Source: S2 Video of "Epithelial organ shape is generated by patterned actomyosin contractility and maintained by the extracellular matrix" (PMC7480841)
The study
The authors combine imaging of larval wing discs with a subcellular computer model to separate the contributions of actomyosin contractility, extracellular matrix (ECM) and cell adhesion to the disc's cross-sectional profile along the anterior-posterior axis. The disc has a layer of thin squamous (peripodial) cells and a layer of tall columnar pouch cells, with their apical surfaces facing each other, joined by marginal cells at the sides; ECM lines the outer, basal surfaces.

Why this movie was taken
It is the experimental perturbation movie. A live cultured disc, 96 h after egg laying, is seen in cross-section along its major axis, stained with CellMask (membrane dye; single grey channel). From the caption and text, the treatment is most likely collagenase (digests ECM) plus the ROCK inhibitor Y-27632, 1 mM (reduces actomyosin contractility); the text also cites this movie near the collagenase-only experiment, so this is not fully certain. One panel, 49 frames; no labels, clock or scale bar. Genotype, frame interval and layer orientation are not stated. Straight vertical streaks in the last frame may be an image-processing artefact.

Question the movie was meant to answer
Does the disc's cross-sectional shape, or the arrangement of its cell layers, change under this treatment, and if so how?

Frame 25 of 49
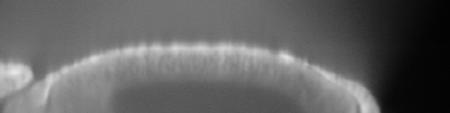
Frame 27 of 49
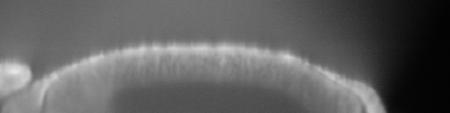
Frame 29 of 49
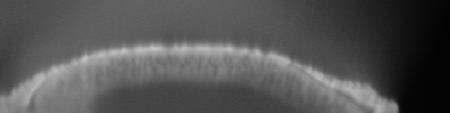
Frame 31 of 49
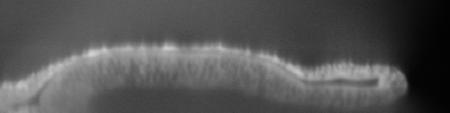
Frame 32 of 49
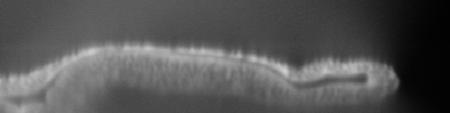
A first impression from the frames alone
The early spreading may be a flap swinging upward, not stretching or relaxation. Frames: in early frames the steep flank runs out of the bottom of the recorded region, so the measured width is not the true margin-to-margin width. As the flank swings up it moves outward and is furthest out when it lies nearly flat at frame 31. Inference: a flank of nearly constant length rotating about a hinge would move out and then stop, so spreading and upturning could be one event. That would remove the need for a separate basal-relaxation step proposed in the notes.

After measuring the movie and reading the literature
Wing-disc edges first slip outward, then swing
In one fly wing disc whose matrix was most likely digested and contractility blocked, the sides first slip a few pixels outward without rising, and later at least the right edge swings up like a flap of constant length, so a simple swinging flap fits the later steps but not the first one.

This is one disc in one movie. The test that would settle the question, whole flank length before the margin tilts, cannot be run because the margin lies below the field until frame 29. The biggest tilt, frames 28-30, could not be tracked reliably.

The disc keeps its dome for about two hours, then its margins spread, flatten and turn up. The reader proposed that spreading and upturning are a single event: a flap of constant length swinging about a hinge. The premise holds. Early width is truncated, and the right edge is furthest out at frames 30-31, when the flap is within about 8 degrees of flat. At 5 min per frame that is the 150-min panel of Fig 9.

The first step does not fit a hinge. From frame 26 to 27 both flanks (2 of 2) move outward without rising while the dome centre stays still: right 4.3 px, left 2.5 px. Swings about five trial pivots all fit worse than free motion on both sides, whereas a synthetic swing and a still frame pair are fitted equally well either way. The left side is weaker: one of three sub-regions carries the shift, and a fit allowing stretch reduces it to 1.1 px. The next step speaks against a sustained slide: the left flank continues outward, but the right fits as inward and down. In all, 3 of 4 flank-steps go outward. Whether the flank also stretches is unresolved, since rigid and stretching fits are equally good.

The later part fits a swing in angle and length. In 2 of 2 registrable steps the right flap rotates up, 7.5 then 5 degrees, with strain within 2%. But the bend travels inward by about 47 px between frames 28 and 31 and the tip retreats after lying flat. The peripodial layer thickens around the bend, which is compatible with the squamous pull the authors propose; that cause is not tested here.

Pouch-wide flattening is not seen, unlike discs fixed after collagenase alone. The authors' simulation of matrix loss with adhesion kept lengthens first and turns up afterwards.

I put an outward slip followed by a constant-length swing at 45%, a single swing at 25%, and tissue moving through the plane at 25%. The source paper shows these frames and the upturn, but nothing I read gives the order of steps. Collagenase relaxing basal tension is established. What is left as new is a small kinematic point, mainly a warning about truncated width.

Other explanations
(1) Reader's single event, constant-length flap on a hinge (25%). For: flank hidden at start, furthest out when flat, later strain about 0, a path of ~105 px would fit ~20 px hidden at frame 26 (inference). Against: fixed pivot rejected at 26->27 in 2 of 2 flanks; bend travels inward ~47 px (f28-31); tip retreats after flat. A swing on a hinge that slides, or through a bend outside the field, is not excluded. (2) Section slip or 3D turning of the disc (25%). For: 28-30 cannot be registered; the neighbouring object leaves the field; right 27->28 moves the wrong way; nothing in one reslice excludes it. Against: 26->27 matches at NCC 0.96-0.97 with both flanks outward and the dome still. (3) Pouch-wide flattening after matrix loss (5%). For: collagenase alone thins pouches (S4 Fig C) and enlarges basal area (PMC6218478). Against: no fall in pouch height here. (4) Drift or display artefact (<2%): still pairs give 0 +/- about 1 px.

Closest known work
Nearest: PMC7480841 (source, opened in passages): same frames and the upturn itself; what is left is only the order and kinematics of the steps. PMC6218478 (opened around 'collagenase'): collagenase on wing discs removes folds, enlarges basal area, cuts basal recoil about threefold; no margin swing, no ROCK inhibitor. PMC13728232 (opened in passages): concave-to-convex inversion after collagen IV loss at pupariation; in vivo, no flap-length analysis in passages read. PMC6035286 (opened in passages): proteolysis drives columnar-to-cuboidal flattening in pupal wing, leg, and trypsin-treated haltere; different stage. PMC10954670 (opened in passages): growth and cytoskeleton set pouch curvature and height; nothing on margin kinematics seen. PMC6589077, PMC11637009: abstracts only.

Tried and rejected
My earlier claim of a 4-5% flank extension over frames 26-29 is withdrawn: only 26->27 is firm, and it is outward displacement, not proven stretch. Straightened-strip correlation failed beyond 27->28. Cell-striation spacing too coarse, 7-11 px without trend. Automatic cleft tracing left the cleft in frames 25-28; discarded. Patch tracking slips by a cell period on the dome at 27->28; used only for 26->27. Six-parameter affine on the distal flap alone gave +4.2 deg (downward) at 26->27 and -13.6 deg rigid part at 30->31 against -7.5 in the constrained fit, so it was not relied on. Basal-edge detector sometimes jumped to an inner edge (19-24 px values ignored).

